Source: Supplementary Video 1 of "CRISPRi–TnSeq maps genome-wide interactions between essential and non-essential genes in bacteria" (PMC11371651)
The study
The authors knock down essential genes by CRISPRi in transposon-mutant libraries of Streptococcus pneumoniae to map genetic interactions, then follow up selected genes, including ones linked to the cell wall and division, with growth tests and microscopy.

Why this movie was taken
To look at the protein CozEb (SP1505) in live cells of strain TIGR4. CozEb carries GFP at its N-terminus (green); which of the two GFP strains described was used is not stated. Left panel: no drug, a chain of 16 cells. Right panel: 5 µg/mL daptomycin, a cell wall disruptor, a chain of 8 cells. TIRF (HILO) microscopy at 37 °C; cell outlines are not shown. The printed clock runs from 0 to 100000 ms. The paper gives one image every 45 ms, which does not obviously fit the clock and frame count. The bar has no length label in the movie; the matching still figure gives 5 µm.

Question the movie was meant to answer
Where is GFP-CozEb in the cells, how does its signal behave over time, and does daptomycin make a difference?

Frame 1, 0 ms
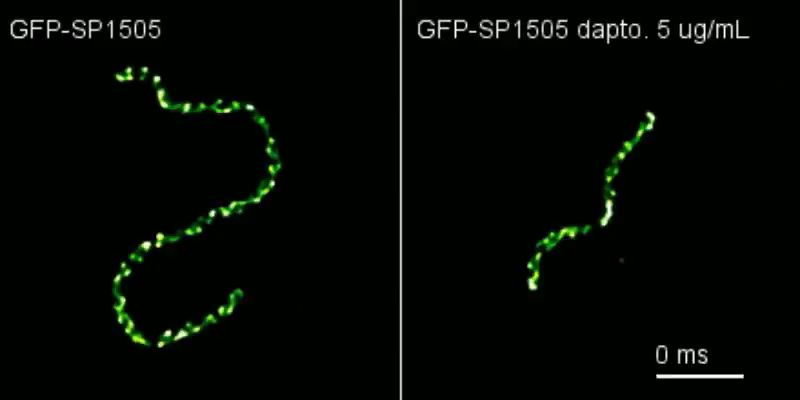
Streptococcus pneumoniae divides in successive parallel planes, so unseparated daughters form chains like these, reported as 16 untreated cells and 8 in daptomycin. CozEb is a multi-pass membrane protein. Its relative CozEa is needed to place the wall synthase PBP1a at midcell, where pneumococci build both peripheral and septal peptidoglycan. CozEb sits in the same complex and influences cell size, but PBP1a stays at midcell without it, although extra CozEb can replace missing CozEa (PMC7593971). Daptomycin is a lipopeptide that inserts into phosphatidylglycerol-rich membrane; in other Gram-positive bacteria it also binds lipid-linked wall precursors and disturbs the synthesis machinery (PMC7081307). The movie therefore asks whether CozEb stays put or moves, and whether this stress changes that.

In untreated cells, GFP-CozEb is concentrated in many small foci over a dimmer, continuous signal, often on both flanks of the chain, as expected for clusters in the membrane. The foci do not reduce to one regular band per cell, though without outlines septa cannot be assigned. In daptomycin, foci persist, but CozEb also forms larger, brighter patches at both chain ends and beside a signal-poor gap mid-chain, perhaps a cell junction. Drug-induced clustering is possible, but one chain per condition and unknown exposure time cannot establish it, and a single frame says nothing about mobility.

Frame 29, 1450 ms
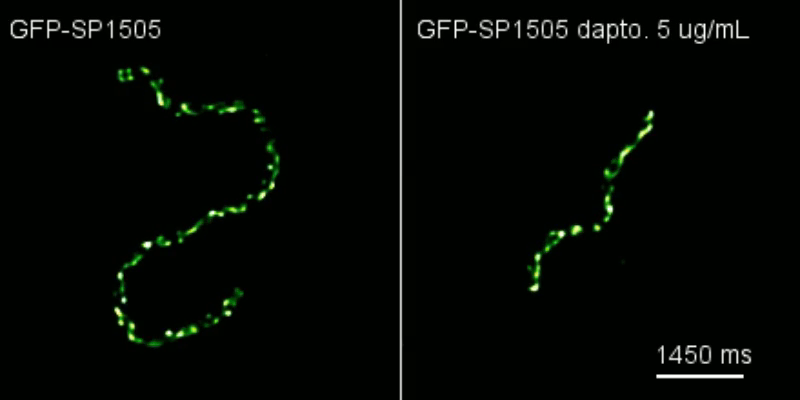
GFP-CozEb is redistributing within the membrane of both chains on a sub-second scale, while the cells themselves hold their positions. In untreated cells, most foci appear, fade and regroup between successive views, but a few compact spots, including a bright one mid-chain, are in place in every view, so some sites already hold the protein. Lateral diffusion of the protein or small clusters is a likely cause of the reshuffling; the septal synthase PBP2x, driven by wall building in pneumococci, moves only about 20 nm/s (PMC6386697), too slow for it. GFP blinking and low photon counts could produce similar flicker, and individual foci cannot be followed reliably here.

Daptomycin has not frozen this pattern. The large patch beside the mid-chain gap breaks into separate foci by about 1000 ms, and the gap itself is bridged at 200 ms, so it was not a fixed CozEb-free zone as the first frame might have suggested. One chain end stays bright in nearly every view, hinting at local retention. The continuous signal thins in both chains, probably through photobleaching, so this is not evidence of CozEb loss or a drug effect.

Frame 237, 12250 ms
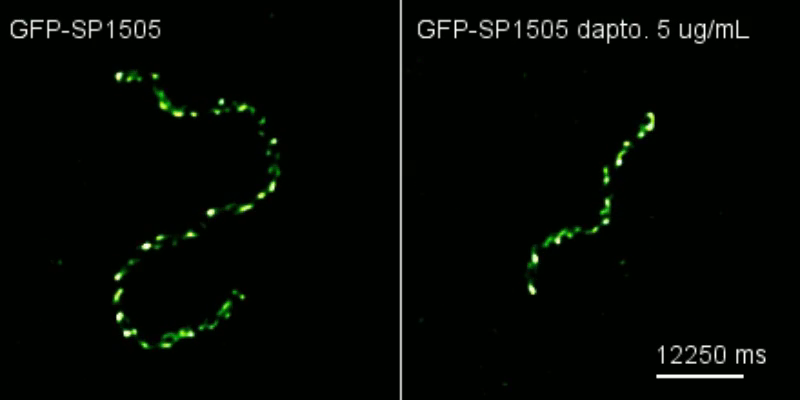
GFP-CozEb appears both mobile and locally retained: the pattern keeps reshuffling along most of both chains, but a few sites stay rich in it for more than 10 s. In untreated cells about six sites hold CozEb through nearly all of this stretch, among them a compact spot mid-chain, a neighbour about 2.5 µm away if the bar is 5 µm, and sites on the lower bend, while the foci between them change. The spacing is close to one cell length by the reported cell count, so some may be septa or cell junctions. Over this stretch the remaining CozEb still traces both flanks of the cells, as a membrane-wide pool would. In pneumococci the kinase StkP likewise sits at septal rings while also diffusing through whole cells (PMC6386697). CozEb could be pausing on division proteins in the same way, though a septum's doubled membrane seen edge-on would also look brighter without binding.

In daptomycin, CozEb stays concentrated at one chain end, while at the other it shifts between compact patches and a hook, probably following the curved polar membrane. Elsewhere almost no site holds it for long, so this chain is less patterned than the untreated one. With one chain each, that difference cannot be assigned to the drug.

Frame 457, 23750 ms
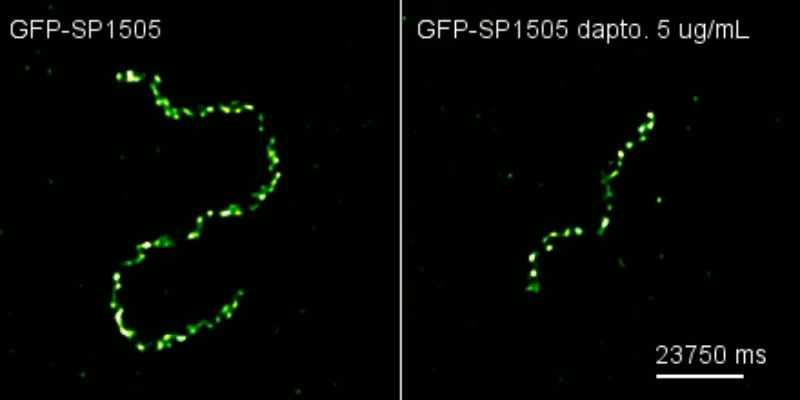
GFP-CozEb keeps redistributing through the membrane over these 11.5 s, but it is now held at more places than before. In untreated cells, about nine sites along the chain are CozEb-rich in nearly every view. The mid-chain site stays bright throughout and its neighbour about 2.5 µm further along is almost as steady, varying mainly in strength, while foci around them merge, split and vanish within 2 s. The stable sites fit septa or junctions, where CozEb could bind division proteins or doubled membrane could add signal. A site may outlast its molecules: diffusing CozEb could exchange there, but this movie cannot separate exchange from a fixed cluster.

In daptomycin, one site at the mid-chain bend starts to hold CozEb and is present in most views, the first lasting site away from the chain ends. One chain end, rich at first, dims, brightens again near 20000 ms, then becomes faint and diffuse, so polar retention there is at best intermittent. A mid-chain stretch also empties, refills and empties again. Untreated cells show similar transient gaps, so this is not evidence of drug damage. More background specks suggest weaker signal or rescaled contrast, making long-term brightness unreliable.

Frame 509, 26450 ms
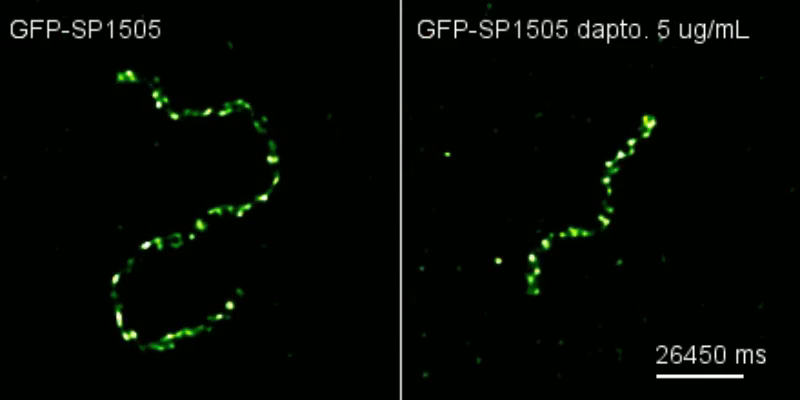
GFP-CozEb keeps two behaviours going side by side: fast reshuffling along much of the membrane and persistence at a growing set of sites. In untreated cells the mid-chain site stays bright throughout and its neighbour is present nearly every time. With a recurrent site on the lower bend, they sit about 2.3–2.7 µm apart, close to the average cell length. They are not alone: roughly a dozen sites spread over the chain hold CozEb through these 2.7 s, which favours something each cell repeats, such as a septum or junction. CozEb beside the stable site briefly traces a loop under 1 µm across, roughly cell width, as expected for protein around the membrane edge. At about 0.1 µm²/s, a guessed value, diffusion would cover some 0.4 µm in 0.4 s, enough to rearrange foci between sites.

In daptomycin, about five sites now hold CozEb in most views, including the mid-chain bend and two places nearer the lower end. Around them CozEb at one chain end splits into foci, then regroups, while the mid-chain gap stays poor in signal and is bridged only faintly. CozEb is therefore both dynamic and locally held under the drug.

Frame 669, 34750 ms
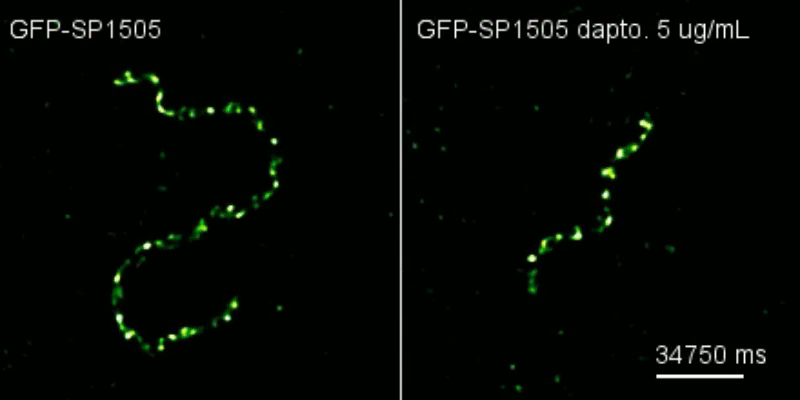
GFP-CozEb is settling into a repeating pattern of fixed sites in both chains, with less of it roaming between them. In untreated cells about 17 sites now stay CozEb-rich in most views. The stable mid-chain site and its neighbour, about 2.7 µm away, persist, and two new ones appear: a site about 5 µm from the stable one, on the other side, and a compact cluster in the terminal cell, recurring from about 26–27 s though it still loosens at times. Such regular sites suit septa, junctions or future division planes, where CozEb probably lingers near the wall-building machinery. Between them CozEb keeps reshuffling, sometimes along both flanks.

In daptomycin the change is sharper: several sites become steady between about 27 and 31 s, including one across the gap from the mid-chain bend and a crosswise one just inside the upper chain end, so about nine are now held. The bend dims briefly near 32050 ms and recovers, while the lower end fades to diffuse signal by 34750 ms.

Mobile CozEb may be captured at these sites, or bleaching of the mobile pool may simply reveal protein held there all along. Because both chains do it, the drug is not required.

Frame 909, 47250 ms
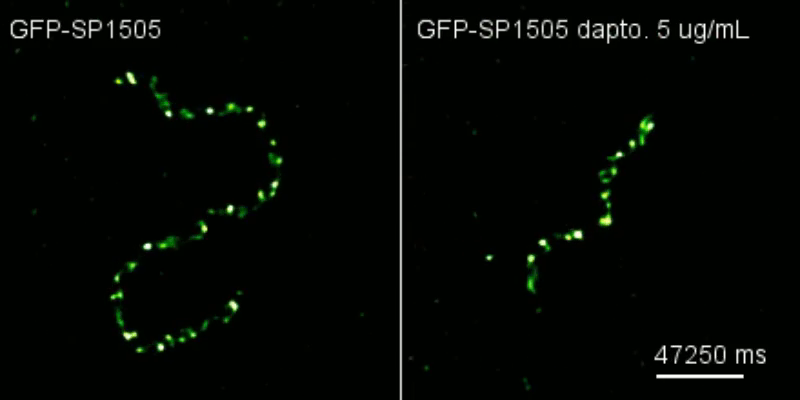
GFP-CozEb continues to consolidate at fixed sites, and the wandering signal between them becomes a smaller part of the pattern. In untreated cells about 18 sites hold CozEb in most views, new ones joining on the upper-right curve and left bend. The terminal cluster, already recurring since about 26–27 s, changes from an elongated or hooked patch at 36000–38000 ms to a compact bright spot by about 41000 ms and stays to 47250 ms. The stable mid-chain site stays bright throughout. Between sites CozEb still spreads into dimmer patches near 41000–43100 ms, then partly regroups, as expected if some protein remains free to diffuse.

In daptomycin, CozEb at the mid-chain bend dims in one view near 41000 ms and is back within about 0.4 s, and the site about 1.8 µm away is present throughout. They belong to a series: about 11 sites spaced on average 0.9 µm apart, roughly half the chain's cell length (about 1.7 µm), now hold CozEb. Two per cell would fit septa or junctions alternating with cell equators. The sites strengthen in both chains, so this is not a drug-specific trend; capture of mobile protein and loss of its signal by bleaching remain hard to separate.

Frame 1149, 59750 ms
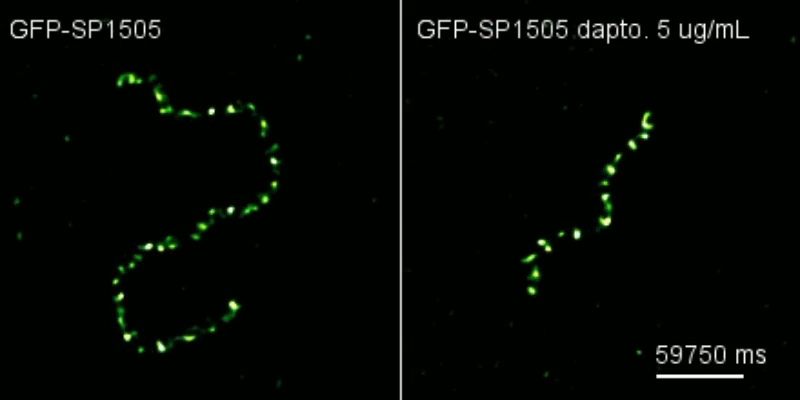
GFP-CozEb now sits in a regular series of fixed sites in both chains, with a residual mobile pool between them. In untreated cells, sites lie about 1.1 µm apart along the chain, roughly half the average cell length. The steady mid-chain site is present in nearly every view; it is compact and lies where the chain's outline narrows, as at a constriction or cell junction. The second mid-chain site, about 5 µm away, is broader across the chain and sits where cells are wide, as at an equator or early division plane. Sites of both kinds lie between these two. CozEb next to the steady site switches from a diffuse patch to two flanking streaks, then foci, then diffuse again, each within about 2 s, so some protein is probably still diffusing. The terminal cell keeps its cluster, though it stretches into a hook.

In daptomycin, broad and narrow sites alternate more clearly: eight broad ones match the eight reported cells, about 1.7 µm apart, including the bend and its neighbour. At the upper end, foci gather into a compact crosswise patch from 53500 to 57700 ms, then a crescent about 1 µm long, around a site that itself persists. No sustained drug-linked shift appears.

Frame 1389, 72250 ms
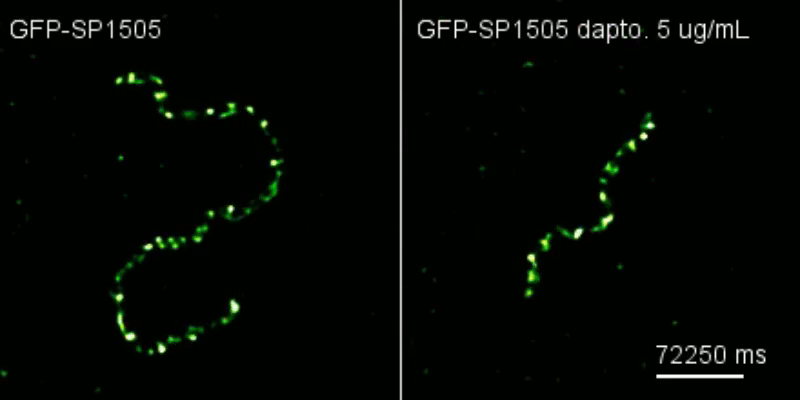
GFP-CozEb is held at the same series of sites throughout, and one of them looks more like a division plane. In untreated cells this is the second mid-chain site, about 5 µm from the steady compact one: CozEb there resolves into two spots across the chain at 61850 ms and a short crosswise bar at 68100–70200 ms, as expected around or across a division plane. The steady site stays a compact spot drawn out along the chain, as at a narrow junction. Beside it, CozEb passes from foci to a smooth band by 63950 ms, then ends as paired foci on both flanks, consistent with a mobile pool. Views 0.2 s apart now show almost unrelated patterns between sites, so fast diffusion and random flicker cannot be told apart.

The terminal cell keeps its cluster in practically every view. At 68100 ms the cluster is dimmer with a faint hook reaching beyond it, and it is compact and bright again at 72250 ms, so its strength varies while the site stays.

In daptomycin, the bend and its neighbour stay CozEb-rich, and so do the crosswise site and a second focus near the upper end, while fainter signal toward that tip changes shape. No sustained drug-linked change appears.

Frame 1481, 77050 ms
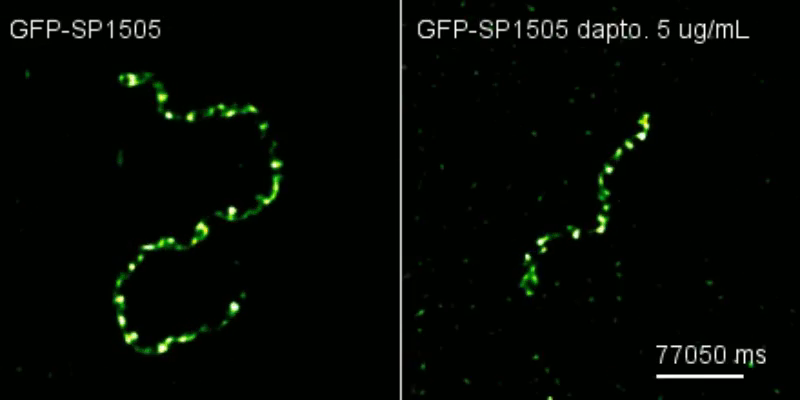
GFP-CozEb stays at its established sites in untreated cells, and a site that fades for a moment recovers in place. In the upper stretch, a dim patch becomes a focus again by 73950 ms and recurs to 77050 ms, about 1.2 µm from a persistent neighbour. CozEb already held this place in nearly every view of the preceding 10 s, so this is recovery of a known site, not new capture. The distance is roughly half a cell length, so one could be a junction and the other an equator, but without outlines this is a guess. Both mid-chain sites persist, while CozEb beside the steady one goes from paired foci to a faint outline in 0.85 s, then to a band and foci again, by diffusion or flicker.

The terminal cluster may not be truly polar: faint signal reaches about 0.8 µm beyond it at 77050 ms, so it could mark a division site near the chain end.

In daptomycin, CozEb stays at the bend and its neighbour, and signal at the upper end shifts from foci to a hook at 76250 ms, then a patchy outline. The whole chain begins to slide slowly sideways, by less than 0.2 µm, and its sites move with it. Retention continues in both chains, with no clear drug effect.

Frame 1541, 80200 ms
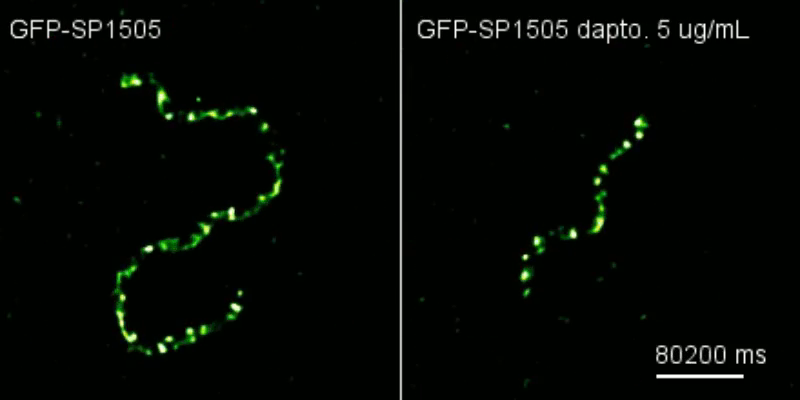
GFP-CozEb keeps the same balance of mobile and retained protein, and the untreated terminal cell gives the clearest new clue. Faint signal beyond its bright cluster becomes a focus at 78100 ms, a hook at 79150 ms and a focus again at 80200 ms, about 0.9 µm further out. This supports the suggestion that membrane extends past the cluster, which may therefore mark a division site rather than the pole. Both mid-chain sites persist, while CozEb between them spreads into a diffuse patch by 78750 ms, regroups within about 0.4 s, then partly spreads again.

A spot off the chain brightens and dims in place before vanishing, so flicker alone, for example from GFP blinking, can mimic some appearance and loss of foci. Changes in the outline of whole patches are better, though not conclusive, evidence for diffusion.

In daptomycin, the bend and its neighbour stay CozEb-rich, and one end alternates between outline and foci, so no drug effect emerges.

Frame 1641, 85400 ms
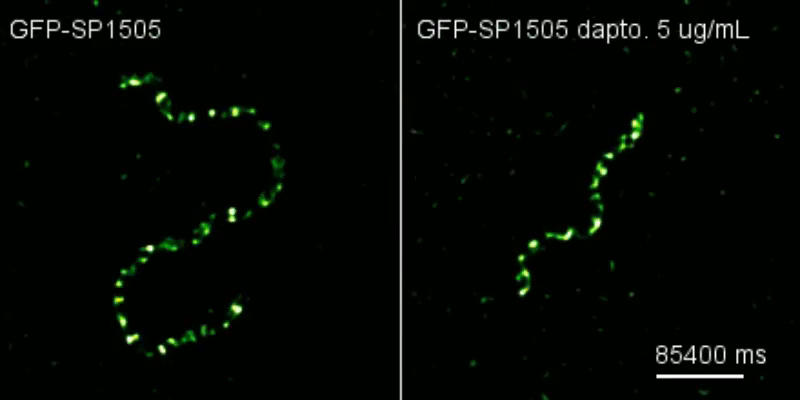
GFP-CozEb stays anchored at its series of sites, and the second mid-chain site looks more like a division plane. CozEb there resolves into two spots across the chain at 83750 ms and again at 85400 ms, about 0.4–0.5 µm apart. That is narrower than a typical pneumococcal cell, so it could be a partly constricted septal ring seen side-on, though two clusters on opposite flanks would look similar.

The upper-right curve offers another candidate: CozEb forms a crosswise bar there at 83750, 84550 and 85000 ms, at a place where it has recurred for tens of seconds. At 85400 ms the bar is replaced by a diffuse patch, so even a lasting site can blur in a single view. Persistence across views matters as much as shape. Beside the steady mid-chain site, which remains compact, CozEb passes from patch to outline, streaks, band and patch again, by diffusion or flicker. Faint signal beyond the terminal cluster returns after 81850 ms, again suggesting membrane there.

In daptomycin, the bend and its neighbour stay CozEb-rich, while the upper end varies around its steady crosswise site. The chain slides about another 0.2 µm sideways as a unit, carrying its sites along. No drug effect emerges.

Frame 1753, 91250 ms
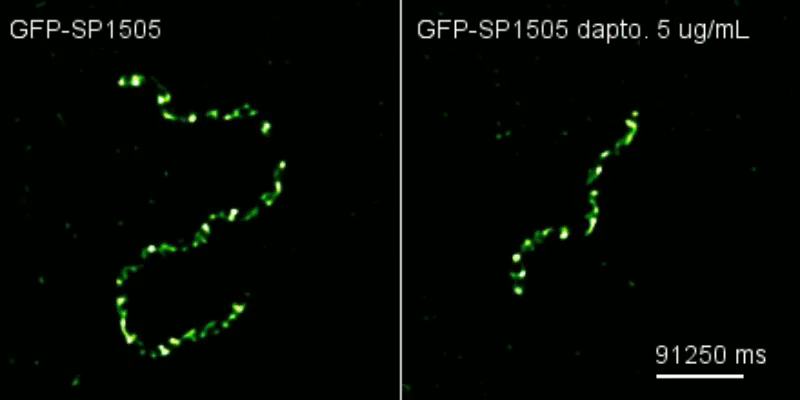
GFP-CozEb keeps its anchored and more changeable pools in untreated cells. At the second mid-chain site, CozEb lies as a bar or paired spots across the chain in most views from 85400 to 91250 ms. Because this crosswise shape recurs at a site that also persists, a division plane is the better reading, although opposed clusters remain possible.

At the steady compact site, CozEb dims at 88300 ms beside an equally bright focus about 0.65 µm away. That focus merges into a band within about 1 s while the site stays, as expected if mobile protein passes near a retained pool. The terminal cluster is still bright at 90200 ms and somewhat looser at 91250 ms, and faint signal beyond it recurs, again suggesting membrane there. On the upper-right curve, a stretch between two sites is dark at 91250 ms but carried signal 0.2 s earlier. It lies in a stretch where CozEb is always weak, so one blank view may be redistribution, blinking or low signal, not loss of protein.

In daptomycin, the bend and its neighbour persist, while signal around the upper end finishes as a crescent and the lower end changes from a hook to foci. The chain drifts on sideways, about 0.25 µm, as a unit. No drug effect emerges.

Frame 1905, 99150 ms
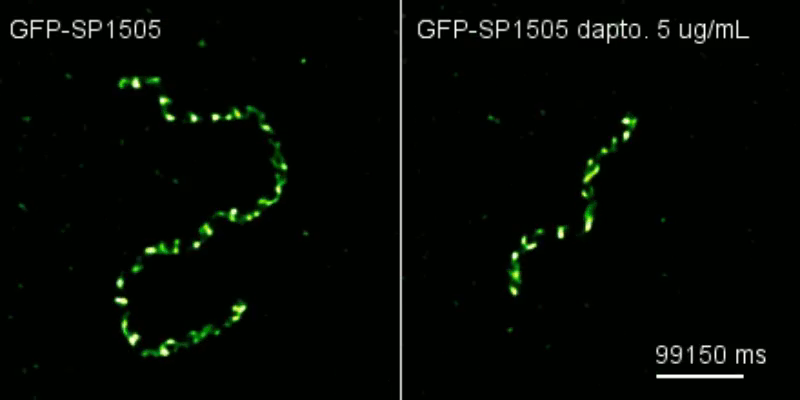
GFP-CozEb stays concentrated at its fixed sites, with weaker and more variable signal between them. The upper-right stretch that lacked visible CozEb at 91250 ms has faint signal again within about 0.2 s, and it is weak but present in later views. A blank this short is most simply a low-signal view or GFP blinking, with fast redistribution also possible.

The terminal cell varies in the same way: its cluster loosens into patchy signal at 95200–96450 ms, is bright again by about 97000 ms and remains at 99150 ms. Both mid-chain sites persist, and the second again forms a crosswise bar at 97900 ms, favouring a division plane, while the first stays compact. Beside the compact one, CozEb passes from a loop to a patch, an arch and foci, as a mobile pool could.

In daptomycin, the bend and its neighbour persist. So do a crosswise site and a nearby focus close to the upper end, although they merge into a single arc at 95200 ms before separating again. The chain has slid about 1 µm sideways since about 73 s, both halves together, so the sites belong to the cells. CozEb shows local retention in both chains; with one chain each, no drug difference can be established.

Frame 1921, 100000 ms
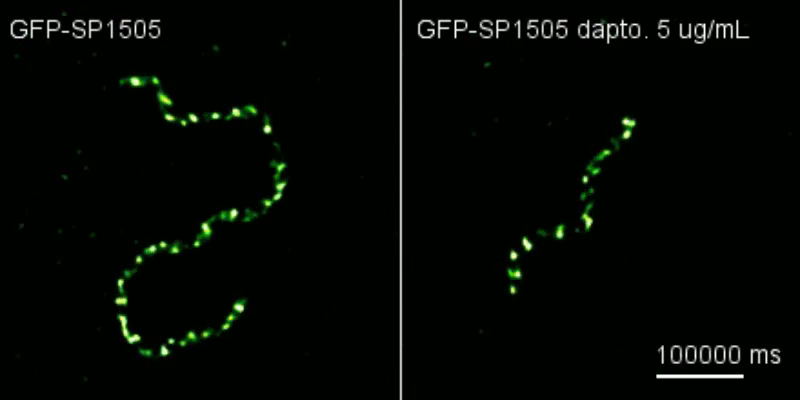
GFP-CozEb ends the recording held at a repeating series of sites, with weaker signal still rearranging around them. In untreated cells the terminal cluster sits inside a faint outline of its cell at 99550 ms, extends into a hook at 99750 ms and is compact at 100000 ms. Its bright core stays in place in each view, so it is the surrounding CozEb that changes within a few tenths of a second, by diffusion or blinking, not the cluster that disperses and re-forms.

Both mid-chain sites persist. On the left bend, CozEb also stays at a site where it lies crosswise at 99150 and again at 100000 ms, about 2.3 µm from the persistent lower-bend site. Crosswise shape plus cell-length spacing makes this another candidate division plane, pending a septal marker.

In daptomycin, the bend and its neighbour stay CozEb-rich, with weak, changing signal between them. This exposure has not visibly prevented local retention, and the chain's array of sites resembles the untreated one, but subtler drug effects remain untested.

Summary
CozEb is a membrane protein in the same complex as CozEa and the wall synthase PBP1a (PMC7593971). In untreated *S. pneumoniae*, GFP-CozEb starts as many foci over a dimmer signal along both flanks (0 ms) and regroups within a second (0–1450 ms), probably by diffusion, with GFP blinking contributing. A few compact spots are fixed from the start. The main change follows: between about 20 and 50 s, CozEb in both chains settles into a repeating array of fixed sites. The share of the pattern's variation that stays in place over 10 s rises from about half to three quarters or more. Sites lie about 1.1 µm apart in untreated cells and 0.9 µm in daptomycin, roughly two per cell, and persist to 100000 ms. Compact sites sit where the chain narrows; broader, crosswise ones sit where cells are wide.

The daptomycin chain holds almost no lasting sites before about 20 s, fewer than the untreated chain, then reaches a similar array. Capture of mobile CozEb, or bleaching of the mobile pool that reveals protein already held, could each explain the settling. Display contrast appears rescaled, so absolute brightness is unreliable. Neither chain visibly grows or divides, as expected for 100 s.

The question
The movie answers partly. GFP-CozEb lies along the membrane and increasingly at regular sites. Rearrangement is clearest early (0–1450 ms), and retention in 47250, 59750, 85400 and 100000 ms. Later flicker between sites is almost unrelated from one view to the next (0.2 s), so it cannot be followed as movement. Placement at division planes is likely at crosswise sites, such as the second mid-chain one (clearest at 85400 ms), but unproven without outlines or a septal marker.

The movie does not establish a daptomycin effect. The early difference in fixed sites is real for these two chains, but with one chain per condition, unknown exposure time and possibly different light histories it cannot be assigned to the drug. Both chains end alike.

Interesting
1. CozEb has about two sites per cell, and they alternate in shape. In daptomycin, eight broad sites, about 1.7 µm apart, match the eight reported cells, with narrow sites at constrictions between most of them; the untreated chain is similar but less regular. Broad sites could be equators or division planes, narrow ones junctions or late septa. Confidence is moderate for the alternation, low for identity; co-imaging FtsZ and a fluorescent D-amino acid would test it.

2. The array sharpens during imaging, earliest at a few narrow sites. Confidence is high that the pattern becomes more fixed, low for the cause. Varying the light dose, and photobleaching recovery with and without PBP1a or CozEa, would separate capture, selective bleaching and light stress.

3. Retained sites travel with the cells. The daptomycin chain slides about 1 µm sideways after about 73 s, both halves together, and its CozEb sites move with it, so they belong to the cells and not the glass. Confidence is high for that, low for the cause, which could be loose attachment or stage drift; fiducial beads and a membrane dye would separate these.

